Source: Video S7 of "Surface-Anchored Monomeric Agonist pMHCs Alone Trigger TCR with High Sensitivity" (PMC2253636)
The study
The authors put mouse T cells on artificial antigen-presenting surfaces of defined composition and test which features of the surface and of the T cell matter for T cell receptor triggering by agonist peptide-MHC (pMHC).

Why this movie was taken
It is the condition without the adhesion molecule ICAM-1, paired with a movie in which ICAM-1 is added. Primed CD4+ T cells from AD10 TCR transgenic mice, loaded with the calcium dye fura-2, are on a glass-supported fluid lipid bilayer carrying only monovalent agonist IEk-MCC–streptavidin. Single panel. Pseudocolour shows intracellular calcium from the 340/380 nm fura-2 ratio; no colour key is printed. The imaging buffer contains Mn2+, which quenches fura-2 fluorescence. Widefield, 40x objective, 25 °C. Frames 5 s apart, stated as 10 min, but the file has 95 frames (about 8 min at that interval), so the exact span is unsure. No clock or scale bar.

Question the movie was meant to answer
Does intracellular calcium change in T cells on a bilayer with agonist pMHC but no ICAM-1, and if so, in which cells and when?

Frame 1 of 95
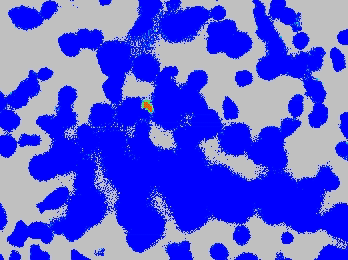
These are primed CD4+ T cells whose AD10 receptor recognises the MCC peptide on IEk, settled over a fluid bilayer that offers this agonist one molecule at a time and nothing for the integrin LFA-1 to hold. From other work, receptor engagement lets Lck phosphorylate the TCR–CD3 chains, which recruit ZAP-70. PLCγ1 then makes IP3, the ER releases calcium, and store depletion opens plasma-membrane Orai channels. Fura-2 reports the resulting rise as a higher 340/380 ratio. ICAM-1 normally helps by holding the membranes close and widening the contact, so the test is whether mobile, monovalent pMHC can trigger without that help.

At this moment nearly every T cell, single or packed into the large clusters, sits at one uniform level, presumably the low end of the scale and resting calcium. That uniformity shows no widespread signalling yet, though it cannot show whether receptors are already bound. The one exception is a spot of different, probably higher, ratio wedged between clustered cells. It covers about half the area of a typical single cell, so it may be a small or damaged cell, a fragment or part of a responding one. Manganese entering through open channels would dim fura-2 at both wavelengths, so cells that fade later could also be informative.

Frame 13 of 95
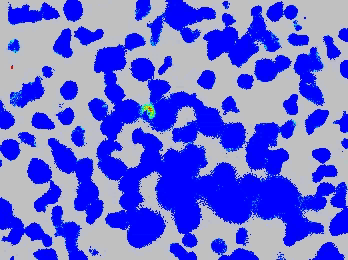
Over roughly the first minute, the T cells keep their calcium at the low level, so mobile, monovalent agonist has not visibly triggered a sustained rise without ICAM-1. Such rises usually start within tens of seconds to a few minutes of contact in other T cell experiments, so this is still early.

The merged masses progressively resolve into separate cells, and a few cells appear where the bilayer was bare, which suggests that cells are still settling into the contact plane. Loss of out-of-focus dye, or manganese quenching that shrinks the area above threshold, could produce the same separation. I therefore would not read it as active crawling or as channel opening. Faint raised flecks on some cells' edges are probably noise in dim signal.

The one high-ratio spot persists, but it loosens into a partial ring with a lower overall ratio, without spreading to its neighbours. That fits a damaged or dying cell better than a typical calcium response, though a small responding cell remains possible.

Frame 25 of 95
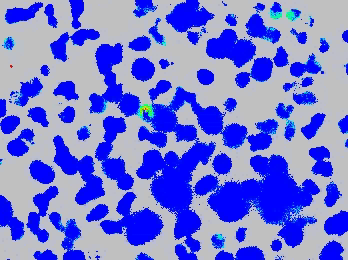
At about two minutes, the first cells that began at resting level show what may be a calcium rise. Two neighbouring T cells of ordinary size near the upper edge climb to an intermediate ratio, one about 10 to 15 seconds before the other, but each is raised over only part of its area. If real, this could be Orai entry after TCR engagement without ICAM-1. It is modest, though: T cells in the paired ICAM-1 movie often switch over most of the cell, to the top of the scale, within about five seconds.

Both cells also shrink in visible area as their ratio rises. Manganese entering with calcium would do that, and responders in the ICAM-1 movie shrink too, yet dim dye makes the ratio unreliable, so the rise needs to persist. Weaker, patchy elevation in several other small or fading cells has the same ambiguity.

Most T cells remain low. The clusters keep breaking into individual cells, some changing outline and position within tens of seconds, so cell movement probably contributes alongside lost out-of-focus signal. Some large round cells barely change size, which argues against a uniform loss of dye. The original high-ratio ring persists without recruiting its neighbours.

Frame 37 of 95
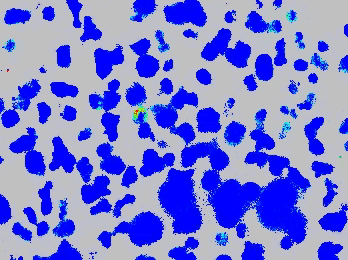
Three minutes in, the T cells still show no spreading calcium response. The two candidate responders near the upper edge did not hold their rise. The first to rise kept climbing on one half of the cell until about 2 min 25 s, then fell over the next 20 seconds to a weak, speckled signal; in its later neighbour the elevated part was lost within about half a minute, leaving a smaller low-ratio remnant. This weakens my reading of them as sustained TCR-driven Orai entry. A brief store-release transient remains possible, especially in the first, but calcium should spread through a cell this small within seconds, so a lasting one-sided rise fits two overlapping cells or dim dye with an unstable ratio at least as well.

Other faintly raised cells, mostly small and on the side nearest that pair, stay patchy as their visible area breaks up. Manganese leak, bleaching or poor dye loading could cause this without signalling.

Most cells keep resting calcium while bending, elongating and separating from neighbours, so they look alive and motile, if probably only loosely held without LFA-1 binding. The long-lived high-ratio ring fluctuates in strength, still without recruiting neighbours.

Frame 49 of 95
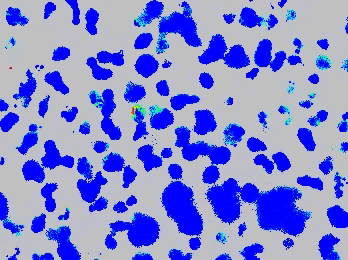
At four minutes, most T cells still hold resting calcium, so contact with mobile monovalent agonist alone is not producing a population-wide response. Cells keep bending, separating and leaving the edges of the large clusters, which again suggests they are alive and only loosely held.

Intermediate ratios now persist in a few cells or parts of cells. A small cell tucked between the long-lived high-ratio ring and a round resting neighbour rises over about 20 seconds and stays patchily raised, and another small cell on the ring's other side gains a raised patch. A further one, near the right edge, changes from an irregular patch to a rounder, weakly raised cell of much the same area, so shrinkage does not explain its ratio. Weak TCR-driven entry is possible in these, but their speckle fits dim dye too.

The raised rims on the same side of many cells, about 20 seconds ago, last a single frame in which the whole field also jumps and then returns. They are therefore a 340/380 misalignment rather than a synchronous calcium pulse, and the ring's own flare in that frame is the same effect. The ring still recruits no obvious spreading response.

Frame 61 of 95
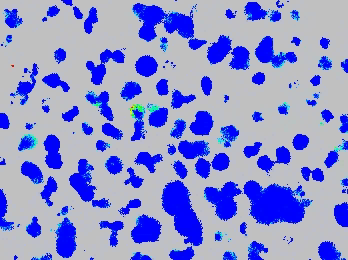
At five minutes, most T cells still hold resting calcium, well past the delay within which agonist usually triggers T cells in other experiments; in the paired ICAM-1 movie the cells that switch mostly do so within about two minutes of appearing. TCR signalling here is therefore probably too weak, or contact too limited, to open Orai channels across the population, though receptor binding itself is not visible.

The right-edge cell I thought might be responding has shrunk and slipped back toward low ratio, which weakens that case. The small cell beside the ring remains patchily raised but does not climb further. One new candidate, an elongated resting cell near the left edge, becomes raised along one side only in the last few seconds, so it needs to persist. The ring's highest-ratio signal strengthened for about half a minute and then sank back, so its present weakness is a fluctuation rather than a trend.

Motility continues without calcium elevation: cells in the central chain part and round up, a low cluster opens into lobes, and several elongated cells become compact. This fits living cells with little adhesion to the bilayer, and shows that shape change here does not require a visible calcium rise.

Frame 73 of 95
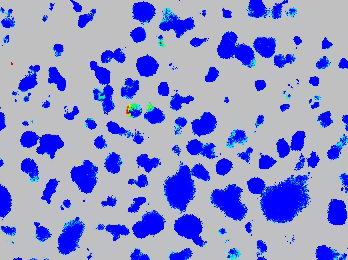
At six minutes, the T cell population still holds resting calcium, and the latest candidate has failed. The left-edge cell that was raised along one side returned to low ratio within about ten seconds as it rounded up, and it has stayed there. A moving cell imaged at 340 and 380 nm in succession would give that one-sided flash more readily than Orai entry would. The elongated cell just below it keeps a speckled, raised tail throughout this minute, but only where its signal is breaking up, so dim dye explains it at least as well.

The ring flickers, gaining and losing its highest ratio from one frame to the next along its outer edge. The small cell beside it shrinks to a brighter-ratio patch over its resting neighbour. This looks more like failing, dye-poor cells than TCR triggering, though a local response is not excluded.

Cell contacts keep rearranging at low calcium: the long lower cluster splits in two, the topmost cluster releases round cells, and the three-lobed group draws together. The cells therefore seem able to move and to hold one another, while agonist pMHC without ICAM-1 probably gives them too little sustained contact to signal.

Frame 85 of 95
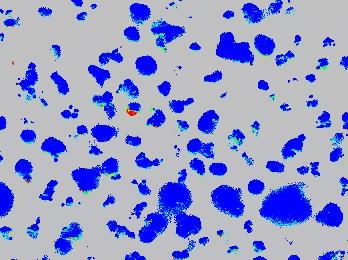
At seven minutes, the T cell population still holds resting calcium, so mobile agonist without ICAM-1 has not produced even a delayed wave of Orai entry. The raised patch beside the ring shrinks steadily to a trace, ending as fading dye rather than a climbing TCR response.

Many cells gain a raised rim on the same lower side in this frame alone, and the ring's highest ratio moves to that side too. A 340/380 offset explains this better than a synchronous pulse, so I would now put part of the ring's earlier fluctuation down to the same effect. The ring remains genuinely unusual.

Cells keep rearranging while calcium stays low. The pear-shaped central cluster rounds up, its upper lobe draws away, and its lower edge meets two neighbouring groups; an elongated lower-left group divides into two lobes; and two cells on the right join. Cell–cell contact evidently continues without raising calcium, probably through adhesion between T cells that the bilayer lacks.

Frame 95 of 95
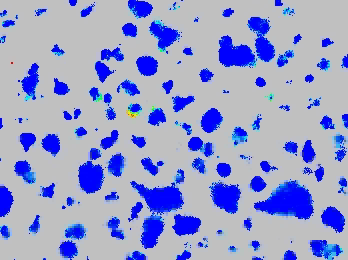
By the end, nearly eight minutes in, the T cells remain at resting calcium as a population, so mobile monovalent agonist without ICAM-1 has evoked no convincing sustained response. A few cells stay weakly raised, including a small cell near the ring whose raised patch has come and gone since before the four-minute mark without spreading through it, which fits dim dye better than triggering. The movie cannot say whether receptors bound pMHC, or show that these cells could respond. In the paired ICAM-1 movie, many AD10 cells do climb to the top of the scale, so the readout can report triggering.

The raised rims vanish by the next frame, supporting misalignment. The ring dips then too, but regains its highest ratio within seconds and stays brightest on the same side, so the offset explains only part of its pattern.

Cells keep remodelling: a small neighbour joins the central cluster as an arm while the groups below detach, the largest cluster draws out a point, and the pair that joined on the right separates. Motility and T cell–T cell contact thus persist without a calcium rise, probably because contact with the bilayer stays too limited for effective triggering.

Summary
AD10 T cells should read IEk-MCC through their receptor, then Lck, ZAP-70 and PLCγ1, whose IP3 empties ER stores and opens Orai channels (known from other work). Fura-2 tests that last step. Here, mobile monovalent agonist without ICAM-1 left the population at a low ratio, presumably resting calcium, from the start to about 7 min 50 s. One high-ratio spot was present at the outset and became a flickering ring the size of a small cell, more like a damaged or dead cell than a triggered one. Two neighbouring cells rose modestly, each over only part of its area, just before 2 min; both had fallen back by about 2 min 45 s. Later candidates, at about 4 to 5 min, stayed patchy, faded or reversed. Meanwhile the merged masses resolved into separate cells, which bent, rounded, parted and rejoined. The cells therefore looked alive and motile but apparently untriggered, probably because contact with the bilayer was too limited. Receptor binding and contact area were not visible.

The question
No convincing, sustained calcium rise occurs in the population; most cells look as low at 4, 6 and nearly 8 min (frames 49, 73, 95) as at the start (frame 1). Exceptions are few: the ring, already raised in frame 1; the pair near the upper edge around 2 min (frames 22 to 34); and small, patchy cells afterwards. None recruits neighbours or climbs to a lasting whole-cell response. In the paired ICAM-1 movie, by contrast, many cells switch to near the top of the scale, often within about five seconds and mostly within two minutes of appearing: 45 of 76 tracks spend at least three frames above half scale (some already raised when first seen), against none of 123 here by the same measure. Together the two movies support a need for ICAM-1. The answer is clear for the population but only partial for individual cells, because dim dye, manganese quenching and 340/380 misalignment (frames 45 and 85) could hide or mimic weak signals.

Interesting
1. T cells keep joining, parting and changing shape at low calcium; the largest cluster has drawn out a point by frame 95. T cells on the study's antigen-free bilayer do the same, so agonist is not needed for it. They may adhere through their own LFA-1, which manganese activates, and ICAM-1, as activated T cells do in tumours (PMC6143661). I am confident of the rearrangement, not the mechanism. Blocking anti-LFA-1 antibody, with brightfield imaging, would test it.

2. Visible cell area falls from about 55% to 22% of the field, and unevenly: many small cells become fragments while some round cells and clusters persist. The authors attribute gradual fura-2 loss in the paired movie to manganese, and cells in the antigen-free movie, whose caption mentions no manganese, keep their area throughout, which argues against simple bleaching. Slow manganese entry could reveal channel activity too weak to raise the ratio, but ordinary leak, detachment or departing out-of-focus signal are equally possible. Confidence in that reading is low. Fura-2 excited near 360 nm, with and without manganese, agonist or an Orai blocker, would separate these.

3. The ring keeps a high ratio at its edge for nearly 8 min beside resting neighbours. It probably marks a dead or damaged cell, as the authors state for continuously high cells in the paired movie, though misalignment shapes part of its pattern; fairly confident. Propidium iodide, annexin V and registered raw 340 and 380 images would test this.

